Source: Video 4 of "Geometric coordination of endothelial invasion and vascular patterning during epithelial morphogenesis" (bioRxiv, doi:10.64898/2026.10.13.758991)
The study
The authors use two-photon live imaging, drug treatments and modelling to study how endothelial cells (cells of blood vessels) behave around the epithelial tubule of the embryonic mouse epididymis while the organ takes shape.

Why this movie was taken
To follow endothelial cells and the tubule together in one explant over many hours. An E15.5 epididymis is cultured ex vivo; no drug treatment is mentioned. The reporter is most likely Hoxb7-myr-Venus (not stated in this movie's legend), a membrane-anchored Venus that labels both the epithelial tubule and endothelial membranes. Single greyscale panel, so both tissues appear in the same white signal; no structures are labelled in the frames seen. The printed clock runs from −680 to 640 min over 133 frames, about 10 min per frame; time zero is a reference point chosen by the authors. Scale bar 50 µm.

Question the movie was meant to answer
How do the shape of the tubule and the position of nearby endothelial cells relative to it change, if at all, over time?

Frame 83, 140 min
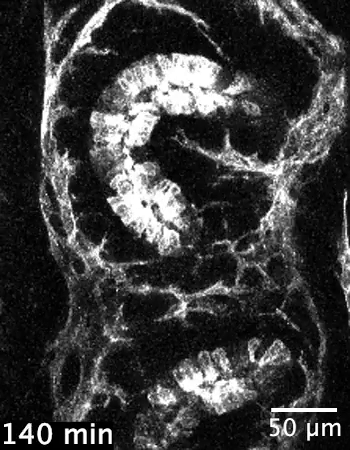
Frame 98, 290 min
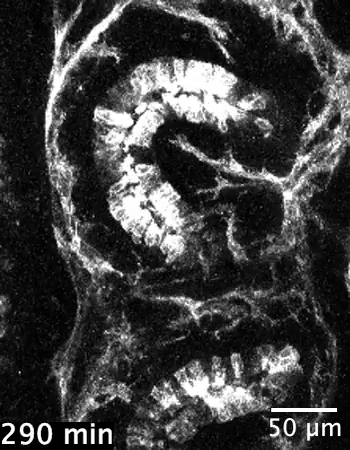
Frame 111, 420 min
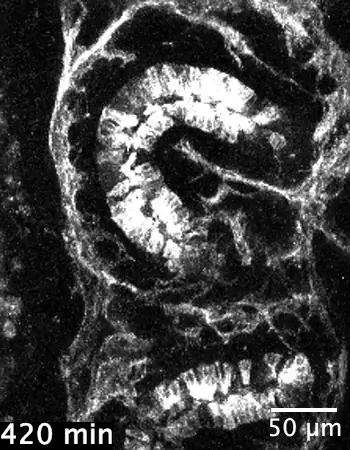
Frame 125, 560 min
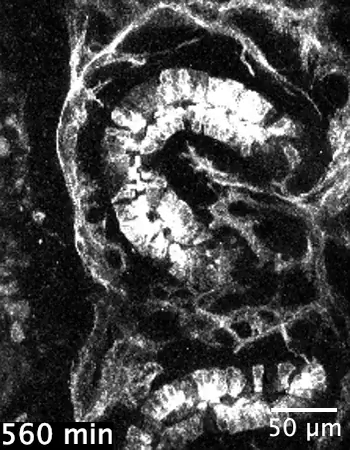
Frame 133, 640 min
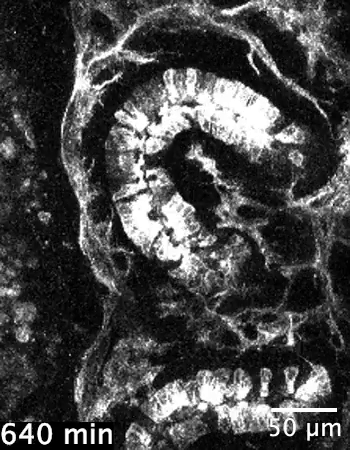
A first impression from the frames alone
The sprout tip holds a nearly fixed standoff from the epithelium for hours while the fold deepens. Seen: the tip splays and rearranges fine processes but stays about 10–15 µm from the inner bend from about 220 min to the end, while the limbs lengthen in view. Inference: an active stop is possible, such as a repulsive or saturating cue, matrix, or a layer of unlabelled peritubular mesenchyme. The tip keeps exploring, so it has not simply become inactive. A passive alternative is that tip and epithelium are embedded in the same tissue and move together.

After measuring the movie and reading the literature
Growing vessel tip halts short of folding tubule
In one cultured embryonic mouse epididymis, the tip of a growing blood vessel stays 10-17 micrometres from the bending tubule in all 47 late frames, as the source paper already reports, and simple carriage by moving tissue could explain the late part.

The cause of the stop cannot be tested here: there is no 3D distance, no mesenchyme marker and no ablation. What follows concerns one sprout in one plane.

The standoff is real. In all 47 frames from 87 to 133 the tip lies 10-17 µm from the nearest labelled epithelium, and in 35 of 47 it falls in the reader's 10-15 µm. The median is 14.1 µm and barely depends on threshold; the same tool sees the earlier approach from about 33 to 13 µm. The gap widens by about 0.3 µm per hour, and the tip's processes keep rearranging. Fold deepening, however, is modest: about 54 to 61 µm in frames 89-125, against 31 to 54 µm before.

Does holding this distance need active sensing? A tip frozen in the image would have been overrun by the moving wall, so the two do travel together. But carriage by tissue could do this. If the frame-91 tip simply moved with the outer vessel or its own stalk, the final gap would be 16-18 µm, against 15.2 observed. Across seven moving landmarks the prediction ranges from 9.8 to 20 µm. Passive carriage is therefore allowed, and I give it about 50%; an active adjustment, about 30%, is not excluded.

The gap is not empty. Video 7, with another reporter, shows dim cellular texture there, and the paper's Figure 2 shows dense nuclei around the tubule with vessels outside. I first favoured a layer of fixed thickness blocking tip and stalk alike. Counts went against it: 30-50 µm behind the tip, the main-movie stalk is further from the epithelium than the tip in 47 of 47 frames, and in Video 7 tip and flank agree within 2 µm in only 17 of 38. I now give that version about 15%.

The standoff repeats in Video 7 (median 18 µm), but not in Video 5, which goes by eye from near-contact to about 15 µm. Fixed tissue shows thin protrusions close to the tubule surface. So the claim covers bright sprout tips, not all processes or all bends.

The source paper reports this as the point of the movie: legend, Figure 4C (N=3), a matching plateau in Figure 5G (N=4), and 30-40 µm to the tubule apex, which fits my gap plus half a tube width. Its Discussion lists mesenchymal deformation among possible cues. A 200 min offset between Figure 4A and the movie clock suggests, without proving, that much of this window lies beyond the plotted curve. The finding is sound but already published; the passive-motion comparison is a small addition.

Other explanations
1. Ongoing active adjustment by a proximity cue (the paper's follow-and-stop rule), about 30%. For: ERK falls around the Stop in N=4 embryos, and EGF-treated tissue shows vessels over the tubule (Fig 5A,G,H); tip processes stay dynamic; the gap is steadier than single-landmark predictions. Against: no cue identified and ERK is not shown to be the sensor. 2. A cell layer of fixed thickness that blocks tip and stalk alike, about 15%. For: Video 7 flank median 15.5 against tip 18.0 µm; cells in the gap. Against: in the main movie the stalk 30-50 µm behind the tip is more than 2 µm further from epithelium than the tip in 47 of 47 frames, and 20-30 µm behind in 40 of 47; in Video 7 flank and tip agree within 2 µm in only 17 of 38 frames, flank is closer in 17 and further in 4; the lower flank is 35-38 µm away; the vessel-free zone in Fig 2A,B looks several cells thick, more than 14 µm (by eye). 3. Artefact of threshold, focus or display, under 5% for the in-plane gap. 4. No endothelial process ever reaches the tubule: contradicted by Fig 3B' and the start of Video 5; Video 7 frame 82 shows a possible crossing.

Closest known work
Nearest: the source preprint 10.64898/2026.10.13.758991 (opened): same movie, same observation, named 'Keep'. Left as new: only the passive-motion comparison and the tip against flank counts in one sprout each. PMC10264076 (passages opened): 3D vessel imaging of mouse epididymis; capillaries encircle tubules and penetrate the sub-epithelial layer in the initial segment and S10, so avoidance would be temporary or regional; no live tip distances in the passages read. PMC4986702 (passages opened): human testicular peritubular cells repel endothelial cells in culture, via PEDF; similar idea, different organ, species and setting. PMC11278975 (passages opened): mesenchyme around the developing duct becomes smooth muscle progenitors, with contractile potential from E16.5; nothing on vessel stopping in those passages. PMC3687373 (search abstract only): photoreceptor avascularity through sFLT-1.

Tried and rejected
Layer of one fixed thickness as best explanation: my first choice, demoted after counts went against it. Tip frozen in place: rejected, it would be overrun. Simple bright threshold: unlabelled mosaic cells notched the inner bend, replaced by a closed mask. Automated tip in frames 53-57: noise, discarded. Faint bridges: nothing convincing against an empty-cleft control. Side branches as contacts: undecidable beside dim epithelium. Video 5 scale detection failed, so its distances are by eye. Video 7 automated tip jumps at some frames, such as frame 80.

